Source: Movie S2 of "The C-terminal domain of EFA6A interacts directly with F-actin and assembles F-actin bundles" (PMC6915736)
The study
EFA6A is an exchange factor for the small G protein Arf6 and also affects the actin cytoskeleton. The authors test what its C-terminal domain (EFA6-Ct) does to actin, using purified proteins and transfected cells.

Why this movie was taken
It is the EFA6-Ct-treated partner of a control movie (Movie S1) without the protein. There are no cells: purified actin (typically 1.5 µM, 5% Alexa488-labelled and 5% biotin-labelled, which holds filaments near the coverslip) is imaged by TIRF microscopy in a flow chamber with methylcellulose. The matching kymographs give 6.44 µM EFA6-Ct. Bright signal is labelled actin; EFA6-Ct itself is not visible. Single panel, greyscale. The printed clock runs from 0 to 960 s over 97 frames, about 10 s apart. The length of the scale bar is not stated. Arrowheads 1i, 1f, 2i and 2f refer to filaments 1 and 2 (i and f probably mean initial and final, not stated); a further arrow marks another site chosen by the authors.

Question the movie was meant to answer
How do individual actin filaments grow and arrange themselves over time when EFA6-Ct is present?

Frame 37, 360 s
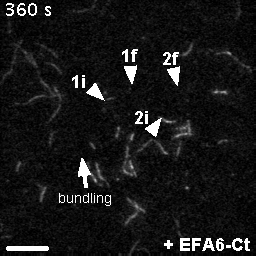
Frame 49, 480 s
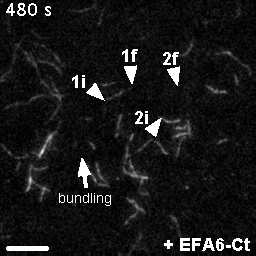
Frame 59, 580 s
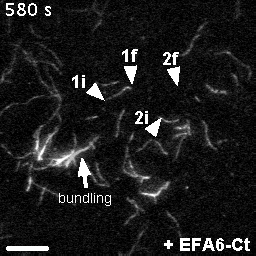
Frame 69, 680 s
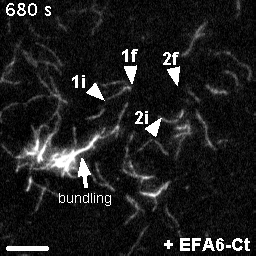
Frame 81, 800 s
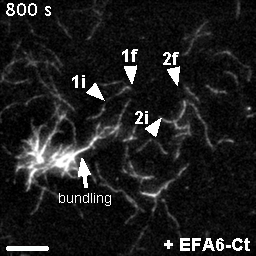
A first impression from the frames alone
Successive bundle arrivals hit one small patch, as if a single three-dimensional network were settling onto the glass. Seen: from about 440 to 630 s almost all the abrupt additions (rod, lower segment, second rod, arrow assembly, segment at the rod base) fall within an area roughly one to two scale bars wide. Much of the remaining field gains only single filaments over that time, apart from the lower bent arm. A diffuse glow surrounds the patch during and after the additions. Known: TIRF excites only a thin layer at the glass, so actin above it is unseen until it descends. Inference: independent captures of single filaments are one explanation. The other is one large bundle network, assembled in solution by EFA6-Ct and crowding, that touched down part by part. This would make the apparent steps and the 'hub' partly a deposition history rather than bundling at the surface.

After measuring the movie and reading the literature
Ready-made actin bundles land on one glass patch
In this one test-tube film, bright actin pieces gather in one small area faster than filaments grow, probably because ready-made actin lands there from solution, but the film without the protein shows similar clustered landings, so this is no proof of bundling at the glass.

The test that would settle this, looking above the glass, cannot be made from the files. There is one treated field and one control field.

Actin filaments normally lengthen from a tip: marked filament 1 gains about eight pixels in thirteen frames. The lower-left patch is built faster. Between frames 45 and 65 ten long pieces (18 pixels or more) were detected, seven of them in the patch; all ten were complete within seven frames. The movie seems to be averaged over three frames, so a sudden event would take three. By that measure four of ten are steps; the first rod is the clear case. The other six, including the large assembly at the arrow, take five to seven frames. The first reader's "abrupt" thus holds strictly for a minority, but tip growth is too slow for all ten.

The clustering is real: nine of thirteen additions lie within one scale bar of one point, against about three expected at random. If newcomers stick to filaments already there, five are expected, and the evidence becomes marginal (p 0.015 to 0.12). Most measured pieces are two to five times as bright per length as isolated filaments, one only about 1.6 times.

The best account is deposition of ready-made, often multi-filament, actin from solution. Methylcellulose was at 0.4-0.8%; above 0.2% it bundles actin unaided, though shown at higher actin concentration. Fig. 1A-h shows that EFA6-Ct forms wide bundle clusters in bulk. The solution source itself was not seen.

The control limits any claim about the protein. Actin alone gave thirteen long additions, eleven of them step-like, including an S-shaped 60-pixel structure at frames 13-19 and a 45-pixel piece at frames 75-78. Its late additions cluster at least as strongly. Fast clustered landing belongs to the assay; whether EFA6-Ct thickens what lands cannot be told from one field each with unknown display scaling.

One network settling part by part remains possible. The pieces are contiguous and the arm fills from base to tip. But independent captures explain the clustering about as well, there is no blurred precursor under the arm, and the glow mostly follows the sharp signal, with a similar halo in the control.

The paper uses the movies only for elongation pauses. The modest lesson: the "bundling" arrow does not show a bundling reaction at the surface. Alternating TIRF and epifluorescence over 400-650 s would decide.

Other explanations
1. Independent filaments or bundles caught one after another by those already landed: about 40% as the cause of clustering. For: filament-weighted null leaves p=0.015-0.13; 6 of 10 additions are gradual; the control clusters the same way. Against: the broad branched mass at f57-61.
2. Side-by-side zippering of surface filaments at the arrow: about 10%. Against: landing pixels were near background before and I saw no neighbours sliding in. Not tracked filament by filament.
3. Tip growth or nucleation in place: about 5% for the 10 long additions, because of speed. Later fringe extension (after f70) may be growth.
4. Display or focus artefact: under 3%. Local change with a steady background; averaging blurs timing but creates no additions.
5. Glow from a hovering network: about 25%. Rival: scatter and tails from bright bundles, as seen round the control S-structure. A small rise (about -1 to 5 by f56, 10.9 at f57) preceded the assembly base, beside rods that had already landed, so it does not separate the two.

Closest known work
Nearest: PMC2443286 (opened at passages): methylcellulose above 0.2% bundles actin with no bundling protein, with a warning for biochemical assays. Same crowder and concern; differs in 9.5 uM actin, confocal and rheology, no landing on glass.
PMC6915736 (source, opened): bulk EFA6-Ct bundle clusters (Fig. 1A-h); no arrival analysis.
PMC4364982 (opened at passages): bundling agents, PEG included, form networks or separate clusters in confined solution; no TIRF landing.
PMC2538570 (opened at passages): 3D asters and stars with Arp2/3 and fascin; similar look, different proteins.
PMC10216264 (opened at passages): crowders kept below bundling level for TIRF; same caution.
Left as new: only the mapped, timed example of clustered fast deposition in one treated and one control movie. 8 title-and-abstract searches found no paper that maps it; landing in TIRF is probably familiar to practitioners (memory, not tested).

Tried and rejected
Against my reading: 6 of 10 long additions are gradual, and the second rod is only about 1.6 times filament brightness. The control is more step-like (11 of 13) and clusters too: at f66-97, 10 long additions, p=0.0003-0.003 against uniform landing and 0.005-0.05 against existing filaments, so no specificity to EFA6-Ct. Control pieces measure 319-483 per length against 222-363 for its filaments, about 1.3-2 times. The uniform null is weak; filament-weighted statistics are mostly not significant at f45-65. No blurred precursor under the arm. Glow as early sign not supported. An earlier brightness measurement with misplaced paths was discarded. Display scaling is unknown, so movies cannot be compared in brightness; the arm is partly saturated. Additions may not be independent, so p values are optimistic.

